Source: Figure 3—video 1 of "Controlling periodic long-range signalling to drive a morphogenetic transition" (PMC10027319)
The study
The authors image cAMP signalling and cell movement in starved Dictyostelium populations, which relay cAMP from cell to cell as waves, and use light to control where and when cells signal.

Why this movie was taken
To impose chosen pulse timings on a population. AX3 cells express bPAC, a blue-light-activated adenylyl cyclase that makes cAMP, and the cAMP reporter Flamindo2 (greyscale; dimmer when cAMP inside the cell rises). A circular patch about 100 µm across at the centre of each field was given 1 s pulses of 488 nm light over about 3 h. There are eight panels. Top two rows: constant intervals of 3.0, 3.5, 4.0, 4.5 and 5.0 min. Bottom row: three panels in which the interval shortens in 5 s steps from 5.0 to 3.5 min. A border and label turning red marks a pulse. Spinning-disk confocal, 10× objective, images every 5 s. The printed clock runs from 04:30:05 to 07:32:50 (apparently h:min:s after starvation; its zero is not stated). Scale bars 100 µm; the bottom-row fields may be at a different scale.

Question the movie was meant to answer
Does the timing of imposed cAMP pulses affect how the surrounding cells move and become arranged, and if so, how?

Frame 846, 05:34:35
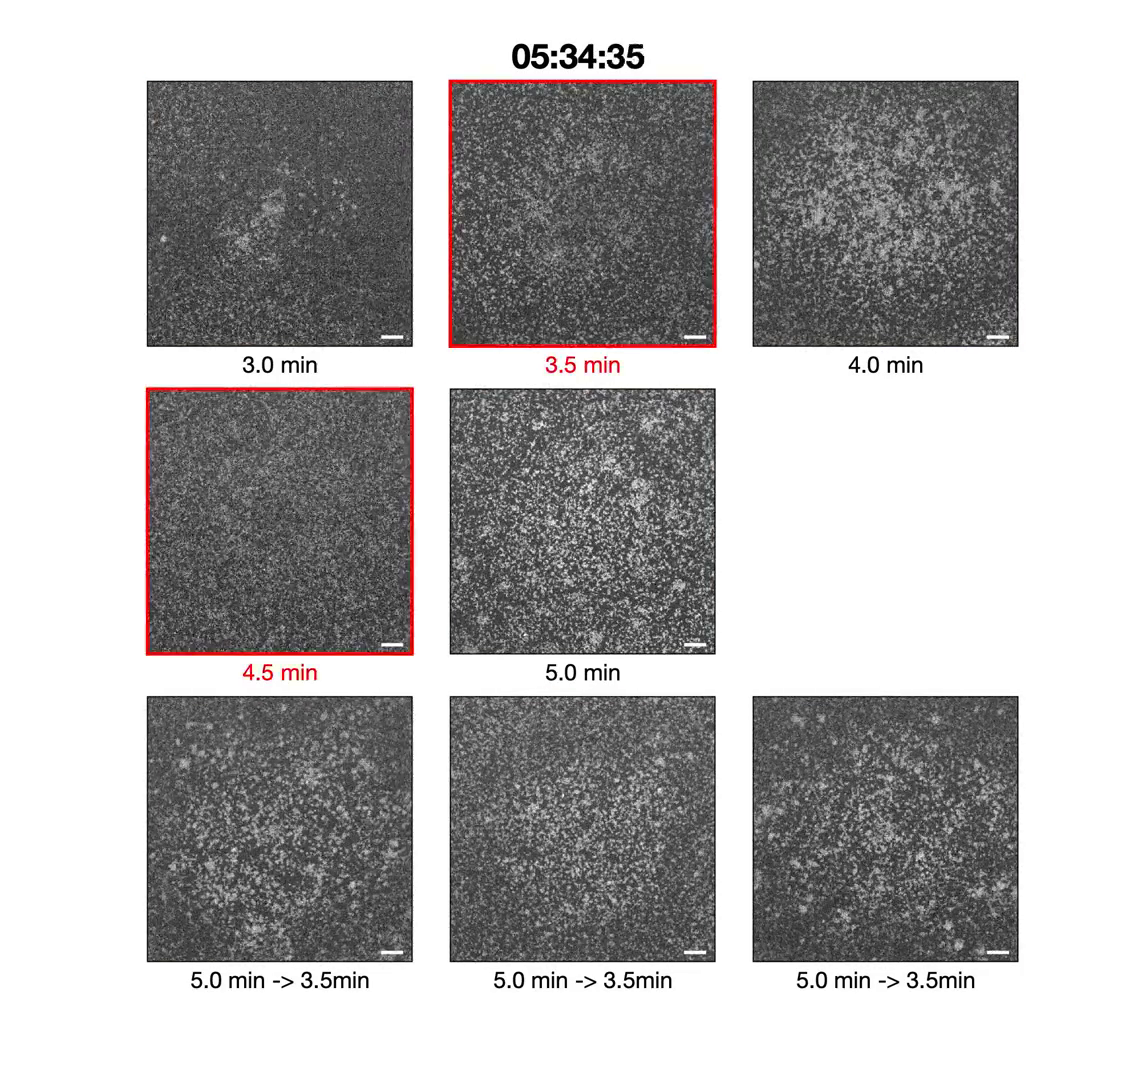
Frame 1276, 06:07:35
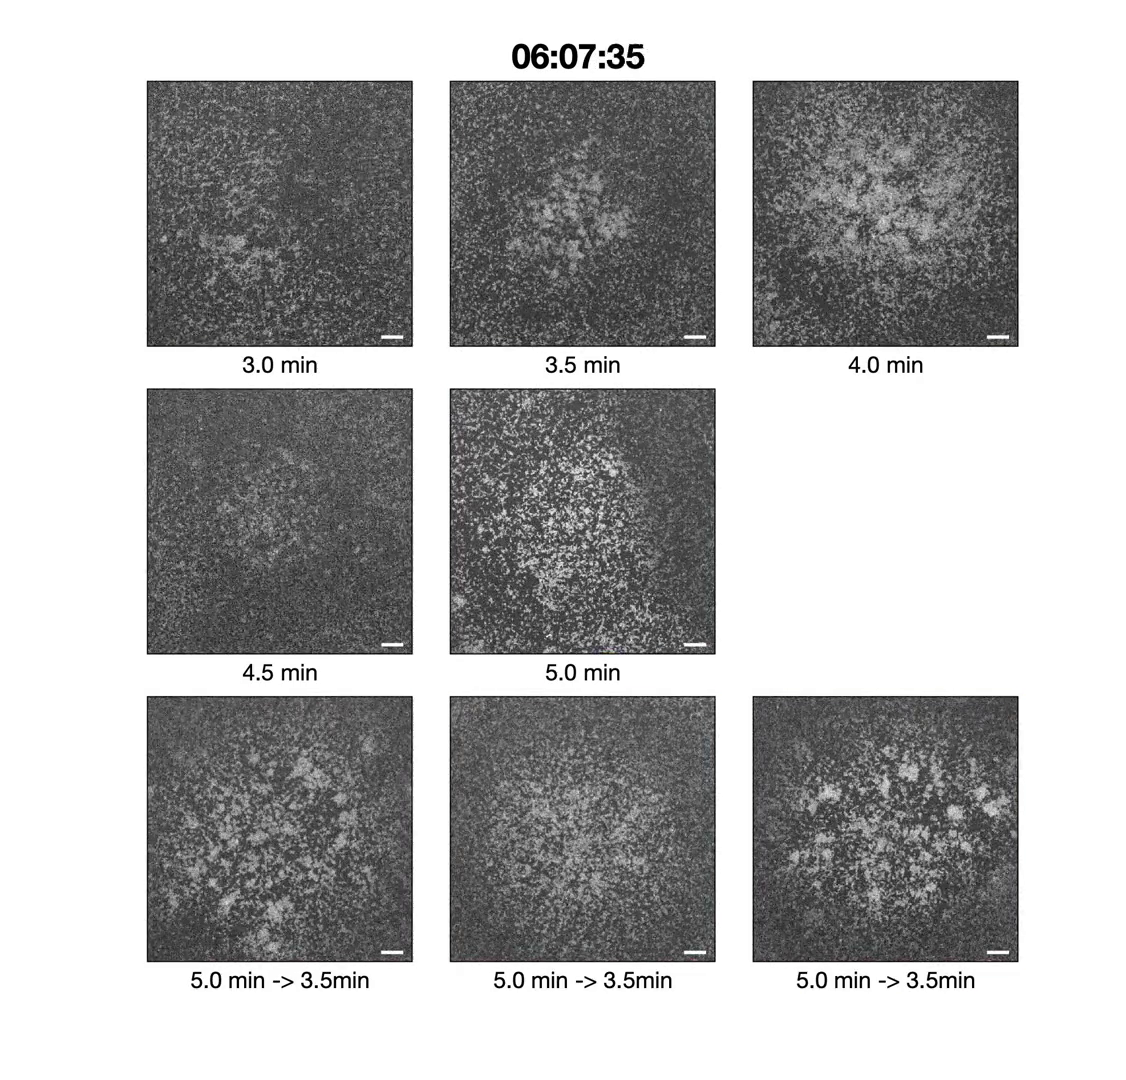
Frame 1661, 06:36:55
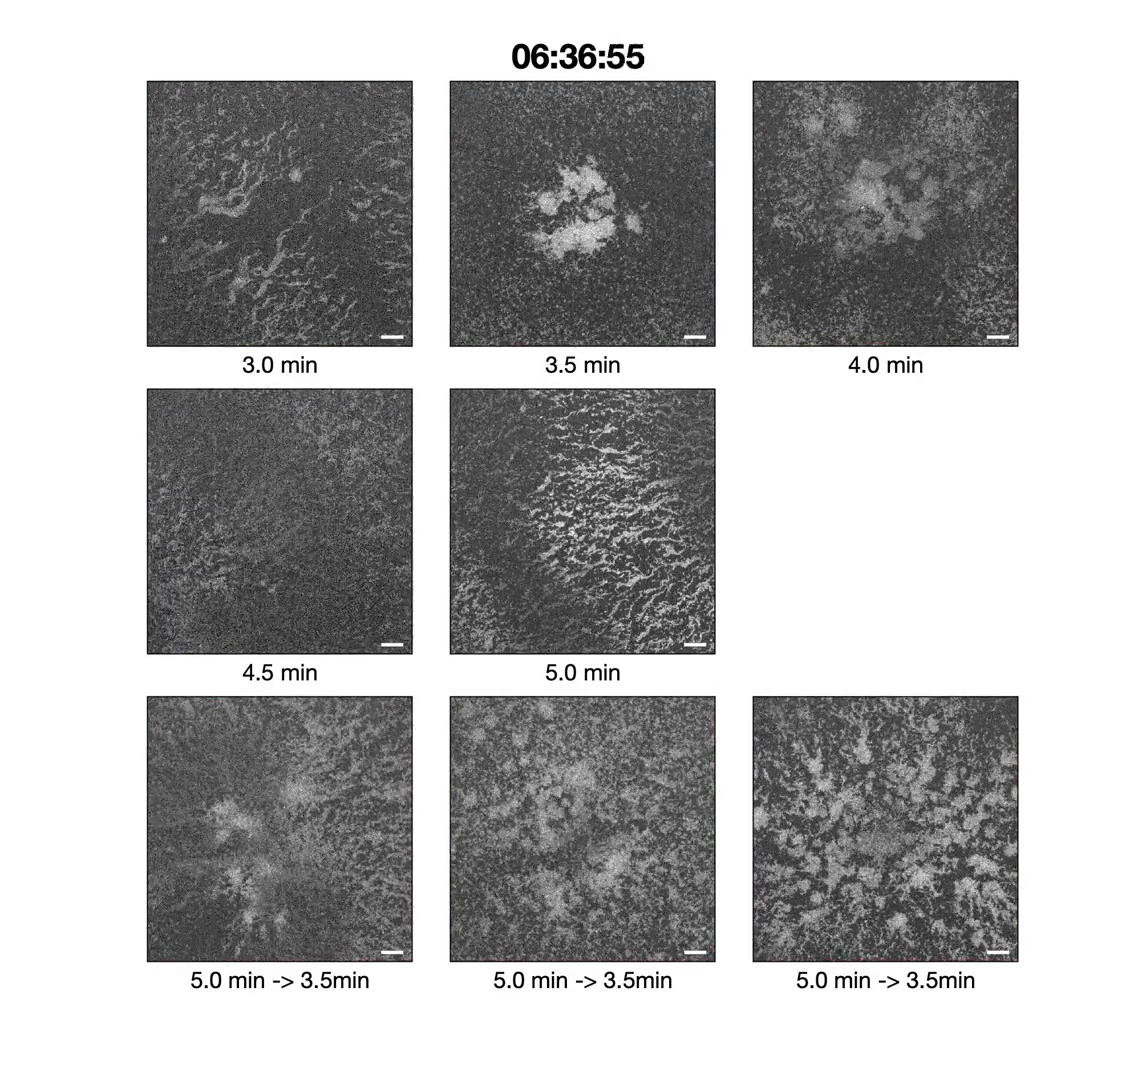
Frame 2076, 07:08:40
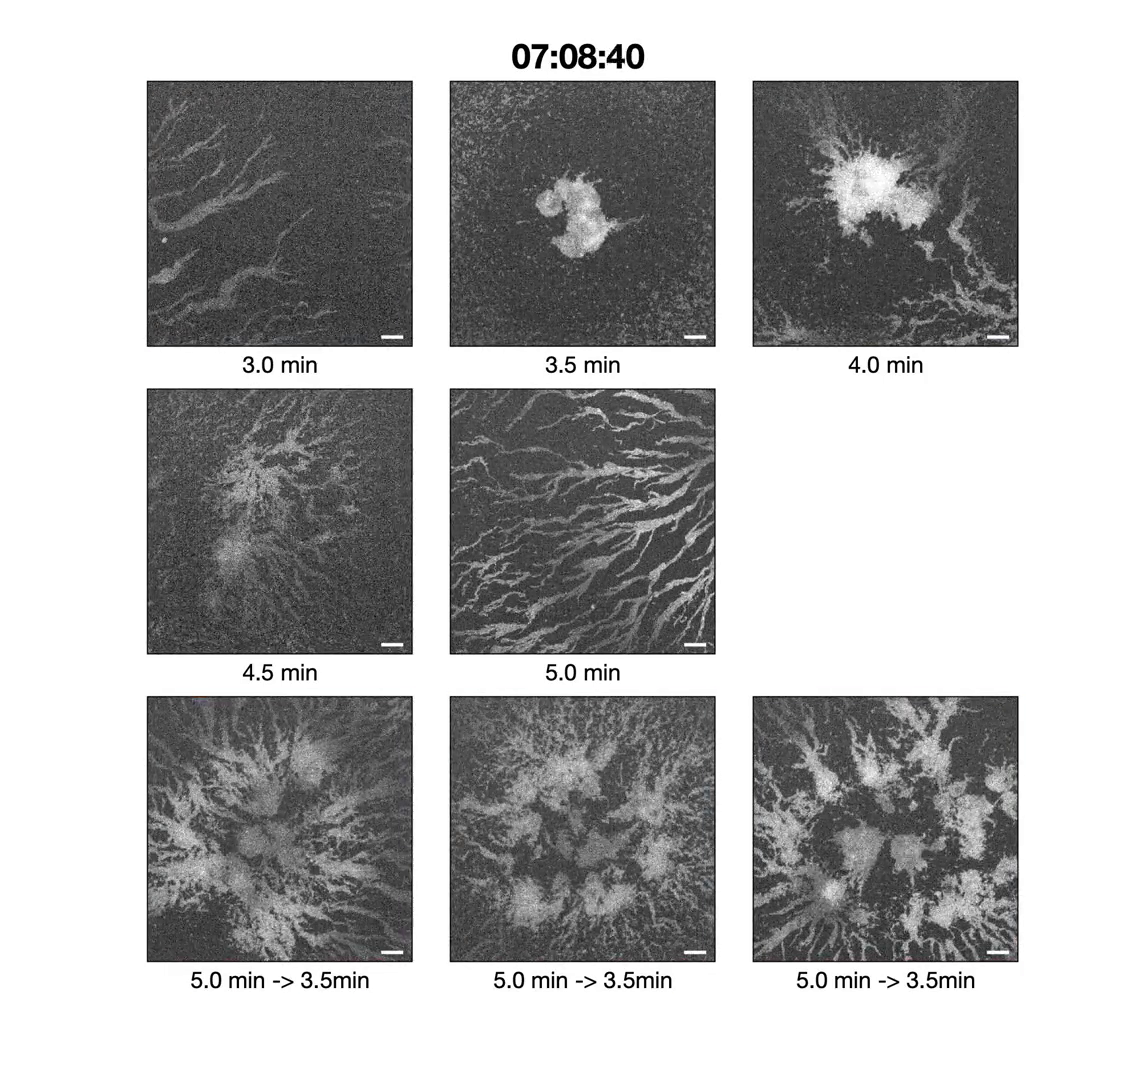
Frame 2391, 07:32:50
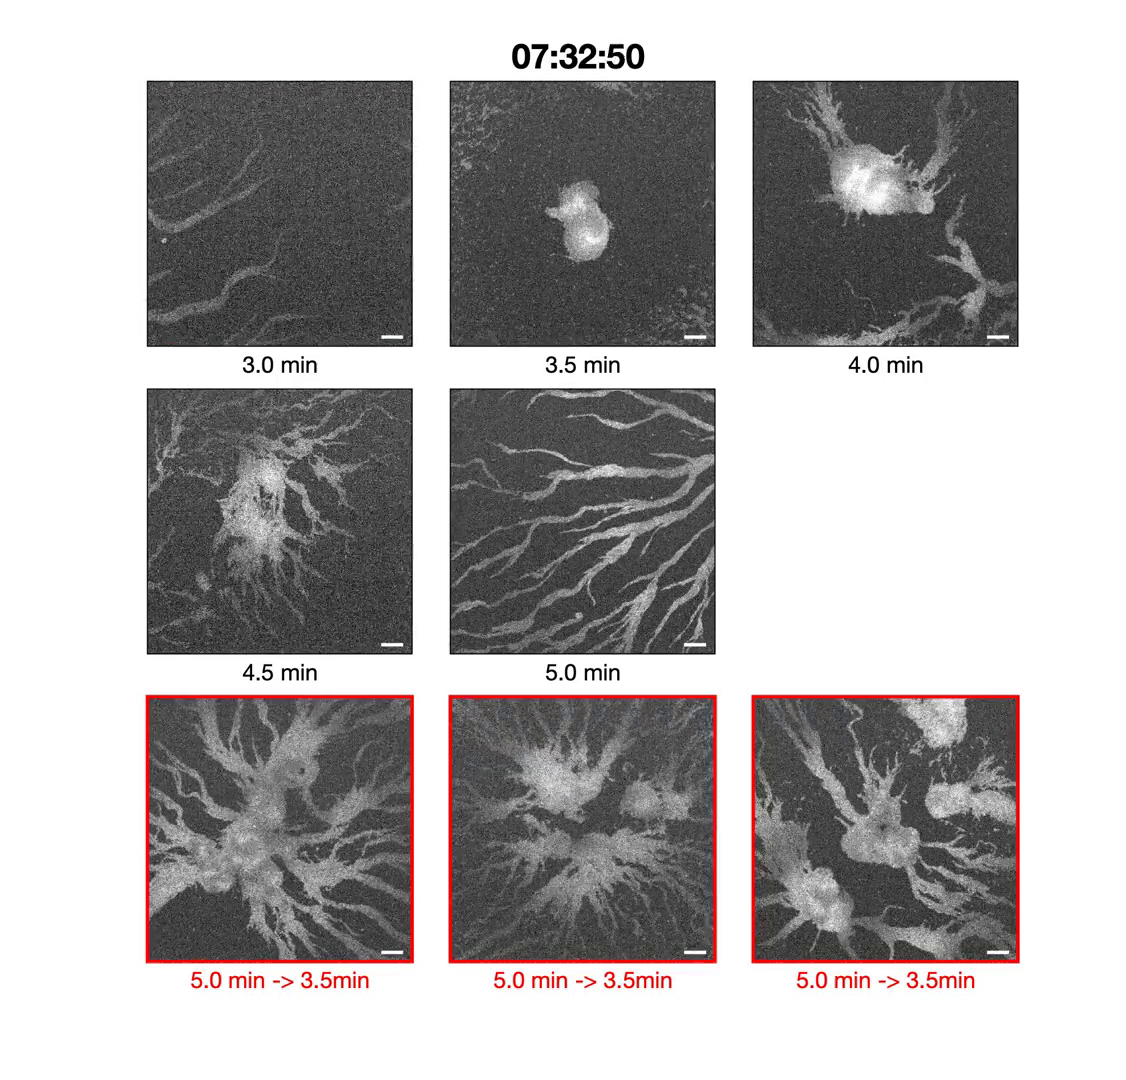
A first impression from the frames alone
Radially aligned cells switch within minutes to many small clumps, after a missed outer response and an unusually fast wave. Seen: the third ramped population is finely radial at 06:29:55 and broken into many clumps by 06:35:25. The second has a few compact central masses at 06:29:55 and many clumps by 06:35:25. The first still streams radially at 06:35:25 and is a field of separate clumps by 06:45:45. The earlier notes put a missed outer response and a wave crossing in under a minute before each change. Constant-interval populations show no comparable break-up. Inference: outer cells that skip a pulse recover fully and then fire nearly together. This phase-like wave carries little directional information, so cells turn to their neighbours. If so, one skipped beat can reset a chemotactic pattern and split a territory, and the ramp briefly outrunning the cells would be the cause. The fields switch at different clock times, which argues against a single shared disturbance, though shared handling or focus effects are not excluded.

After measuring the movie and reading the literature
A dropped beat precedes aggregate break-up into clumps
In three of three slime-mould fields whose imposed cAMP rhythm was sped up, the outer cells lagged ever further until one central beat failed to spread; a much faster wave followed, and within minutes the inward-gathering cells broke into dozens of small clumps, though whether the dropped beat caused this is untested.

Cause is not tested here: no pulse was omitted from a steady train, and cells cannot be tracked. The one within-field test, local wave speed against local clumping, was null in all three fields. What follows is a sequence seen in 3 of 3 ramped fields.

Starving Dictyostelium relay cAMP outward as waves and crawl toward the source. In these fields the imposed interval shortened from 5.0 to 3.5 min. Cells gathered inward, clearly radially in two fields, then broke into many clumps. As the beat quickened, the edge trailed the centre by ever more: 140 then 205 s in the third field, 150 then 180 s in the first. One central beat then failed to spread, and in two fields the last slow waves were broken arcs. The gap for outer cells was only 4.2-4.5 min, because lag had consumed most of a beat.

The following wave, or the next but one in the second field, crossed at 555-1153 um/min instead of 250-294. The largest texture change of each field came 3-4 min after its strongest speed-up, at three different clock times, although pulses were shared. Such timing is unlikely by chance (p=0.0004), and focus or handling would not explain it. Steps were 0.31-0.50 log units, against at most 0.20 in five constant-interval fields. Texture beforehand was flat in two fields and drifting upward in the first.

Several results limit the claim. Thirteen milder speed-ups in constant fields were not followed by comparable steps, and outer cells in the 3.5 min field often skipped beats early without breaking up. A skipped beat alone is therefore not enough. Second-round steps in two ramped fields were no larger than in constant fields. The 4.0 min field clumped gradually without any fast wave, so developmental timing may contribute, as may early clumps acting as pacemakers.

The source paper's speed-period relation predicts 306-358 um/min for these gaps, so longer recovery explains only part of the speed-up. Lost direction as the reason for clumping is inference.

Figure 3C already plots the non-relayed ramp pulses at matching times, and the text notes conglomerates of several aggregates. The nearest outside paper, PMC11829771, reports smaller clumps under 2-min or continuous stimulation. What remains new, as far as seven searches show, is the order of events: growing lag, dropped beat, very fast wave, break-up.

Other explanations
1. Developmental timing (about 0.25): cells become ready to clump at 6-6.7 h and the wave change only sharpens it. For: the 4.0 min panel clumps gradually from about 06:09 without fast waves; R1 drifts before its jump; early skips and early fast waves did not clump cells lastingly. Against: steps locked to each field's own fast wave in 3 of 3, p=0.0004.

2. Clumps cause the wave change (about 0.15): small aggregates become pacemakers. For: R2's 06:29:50 wave starts off-centre and R3 has central clumps before the block. Against: outer texture is flat until the fast wave in 2 of 3 fields.

3. Ordinary recovery (dispersion relation) explains part of the speed. The paper's fit predicts 306-358 um/min at these intervals; observed 555-1153. Early R3 waves were already about 600 um/min, so that fit does not describe every field.

4. Reporter visibility: synchronous recovery brightens clumps together. It contributes, but the gain-insensitive ratio stays raised over many cycles and clumps later become mounds.

5. Focus, handling or stray light (<0.03): three different switch times; imaging at 515 nm.

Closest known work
Nearest: PMC10027319 (source, opened). Same: non-relayed ramp pulses plotted, speed-period relation, multi-part aggregates. Left as new: the growing lag, the 2.1-3.6x faster wave after the failure, and break-up 3-4 min later in 3 of 3 ramped fields.

PMC11829771 (opened, passages): optogenetic cAMP cycles in Dictyostelium; 2-min or continuous light gives smaller clumps, 6-8 min gives aggregates that disperse. Same: timing decides clump form. Differs: constant cycles, no wave block or abrupt switch in those passages.

PMC6408547 (opened, passages): simulations in which streams and centres break once clumps form. Differs: no pacing or dropped beat; supports rival 2.

PMC4935945 (opened, passages): Wenckebach-type block in cardiac models. Same class of block; no cell movement.

PMC4938087, PMC6478855 and PMC13097057: search listing only, not opened.

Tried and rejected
All went against the reading, or limit it:
- 13 of 13 milder speed-ups (1.3-1.9x) in constant fields: no step above 0.13.
- 3.5 min field: frequent skipped outer beats before 6 h, no step above 0.07.
- Second-round steps in R2 and R3 (0.18-0.19) do not exceed the constant-field maximum of 0.20.
- Local slowness against local clump gain: null in 3 of 3 fields. Preceding interval against gain: rho -0.46 in R1 (opposite to a longer-recovery effect), null in R2 and R3.
- Panel-wide slowness against later texture growth has inconsistent sign in constant fields (0.61 in the 5.0 min, -0.52 in the 4.5 min panel).
- The 4.0 min panel clumps without fast waves.
- Full skipped outer periods (gaps above 5.5 min) were almost absent in ramped fields; the skip is a 4.2-4.5 min gap.
- Fixed-threshold clump counts are brightness dependent and high early in several panels.
- R2 was not strongly radial before its switch.
- Figure 1-video 3: streams around a spiral, no clump stage in sampled frames, no ramp, so not a control. Figure 1-video 1 was opened but not analysed.

